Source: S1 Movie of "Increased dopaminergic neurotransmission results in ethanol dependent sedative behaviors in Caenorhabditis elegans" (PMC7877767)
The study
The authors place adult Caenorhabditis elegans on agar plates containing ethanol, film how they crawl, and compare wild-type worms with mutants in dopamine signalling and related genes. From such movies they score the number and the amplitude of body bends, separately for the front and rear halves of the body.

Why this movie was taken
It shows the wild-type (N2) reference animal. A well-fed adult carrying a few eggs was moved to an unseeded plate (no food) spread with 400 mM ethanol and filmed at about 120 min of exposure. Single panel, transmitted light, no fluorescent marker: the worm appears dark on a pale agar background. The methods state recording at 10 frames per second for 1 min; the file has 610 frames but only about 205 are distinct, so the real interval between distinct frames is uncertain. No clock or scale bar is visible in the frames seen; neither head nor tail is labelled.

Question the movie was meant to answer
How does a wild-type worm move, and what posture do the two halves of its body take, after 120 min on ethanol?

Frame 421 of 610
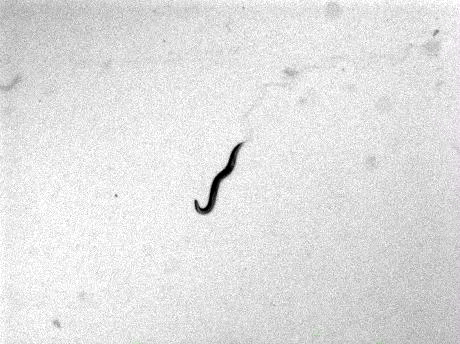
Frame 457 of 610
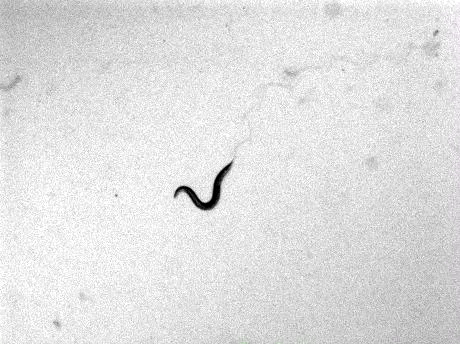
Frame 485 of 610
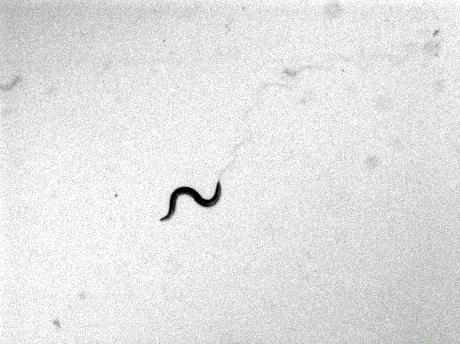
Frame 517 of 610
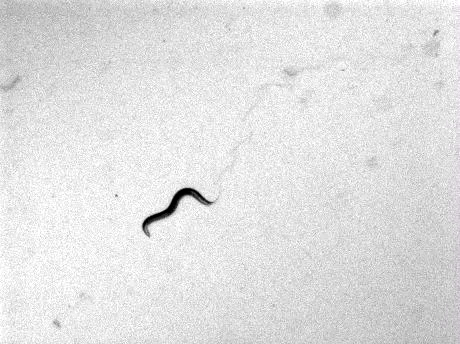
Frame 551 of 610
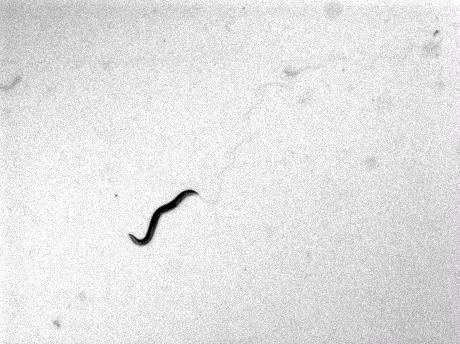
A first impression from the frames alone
Two aborted head switches, each with a slowdown of the whole body. Frames: the nose opens outward after a completed hook and starts to cross. It is then drawn back on the original side into a deeper, wider U (421-433, and again 551-572) before it finally crosses (451 and 589). The notes record the body falling to about half pace during both pull-backs without stopping. Established: head motor neurons such as RMD drive small foraging movements, and trunk motor neurons carry the crawling wave. Inference: the tip can reverse without committing the neck, and a failed commitment may hold up the trunk wave through stretch coupling or a shared descending drive. A local foraging twitch alone would not be expected to slow the rear half.

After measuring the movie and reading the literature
Slow-moving worm takes two stray head swings
Twice in this clip a crawling worm starts to swing its nose across, pulls it back and then crosses; these look like the extra head swings already known from slow crawling, and two events in one worm cannot show whether such a swing also brakes the body.

A worm crawls by swinging its head from side to side and passing each bend down the trunk. The first reader saw two swings that started, failed and were repeated, and proposed that the failure held up the whole body. That cause was not tested: it needs many aligned events and neural recording or silencing, and this movie has two events in one worm.

The nose movements are there, 2 of 2. The nose opens, is drawn back on the original side, then crosses. Tracking of all 203 distinct frames puts the retreats at 431 (28 degrees) and 559 (52 degrees), with no others of 15 degrees in this movie. About the front tenth reverses its curvature while the neck keeps its bend. These half-cycles last 15 and 16 distinct frames; the other fifteen last 8 to 12.

The slowdown is only partly as described. Before the first retreat the worm falls to 0.42 of median speed at 395, recovers fully by 421-425 as the nose opens, then dips to 0.69 at 437. In the second, speed is 0.70 at 551, before the nose opens, and 0.56 at 563. Timing jitter makes the second lead unreliable.

Slowing of the rear half needs no neural link: a worm slides along one track, and neighbouring segments share speed throughout (r 0.90-0.98).

Four sibling movies contain 32 slow troughs, one with a retreat, so slowing does not need a failed swing. Against my reading, slow time in S3, S4 and S6 brought at most one weak retreat each; 3 of 5 retreats overall lie at or within two frames of a trough, which fits either direction of cause; and the first one began at full speed. S2, with a nearly still trunk, shows small nose movements by eye only.

The source paper scores bend number and amplitude. Its text and Figs 1, 2, 3, S1 and S2 do not report these events; Figs 4-7 and S3-S7 stayed unopened. The nearest paper that I opened, Kaplan et al. 2020, describes head-casts: bends that stop before mid-body, nested within the body bend and commoner in slow crawling. Silencing SMD reduces casts without shortening the body-bend cycle. A delayed head-oscillator switch is a further option.

I commit to ordinary head-casts in slow, lengthened half-cycles, about 60%. The braking idea is unsupported, not refuted (about 18%). Nothing here tests an ethanol effect.

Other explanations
1. A failed head switch brakes the trunk through stretch or shared drive (first reader), about 18%. FOR: in 2 of 2 events a dip (0.69, 0.56) goes with the pull-back; in event 1 it follows opening at full speed; speed later rises to about 1.5 of median. AGAINST: the largest slowing comes before event 1; in event 2 speed is 0.70 before the nose opens; 2 of 3 weak retreats elsewhere are at 0.95-0.97; published SMD silencing argues that casts do not stall the cycle. Not refuted.
2. A delayed switch of the head oscillator: the previous bend continues, as after brief head-muscle inhibition (PMC8560089), about 15%. FOR: 2 of 2 half-cycles are long, the bend widens, both on one side. AGAINST: no perturbation is visible, and deep slowing came first in event 1.
3. Rear slowing as a sign of neural coupling: not needed. A nearly inextensible body on one track has linked speeds throughout (neighbouring segments r = 0.90-0.98, foremost to rearmost 0.70). This removes that argument only; it does not say what set the speed.
4. Artefact of repeated or irregular frames, about 4%: it affects short lags, not the postures.
5. Ethanol effect: cannot be tested with one worm; S7 (no ethanol, with dopamine) also has 8 slow troughs and 1 weak retreat.

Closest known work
PMC7014571 (passages opened), Kaplan et al. 2020, nearest: SAME - bends stopping before mid-body, nested on one phase and side of the body bend, commoner in slower cycles. DIFFERS - no ethanol, large samples, neurons imaged and silenced; the authors hold head-casts to be distinct from aborted body bends. LEFT AS NEW - nothing shown; only the untested chance of a small extra dip with a large cast. 
PMC8560089 (passages opened): brief head-muscle inhibition makes the head straighten, then continue the previous bend with phase delay; similar sequence, but imposed. 
Abstract openings only, not opened: PMC6010301, SMDD proprioception in head steering; PMC3391229, head-generated curvature; PMC4653917, gradual turns; PMC3374838, speed fluctuation and dopamine.

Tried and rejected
A curvature-rebound detector at s=4-16% also flagged small events in main (31, 131, 277, 341, 491), with speed 0.86-1.13 of median at the event; these fall below the 15 deg nose criterion. It flagged S2 frame 263, where relative speed is meaningless. Curvature flicker in S6 at about 235-265 looked like casts, but frames show steady bending. S7 jumps at about 337-341 and was tracked in two parts. Seconds not settled: 10 fps would give a 20 s clip, but Methods say 1 min.

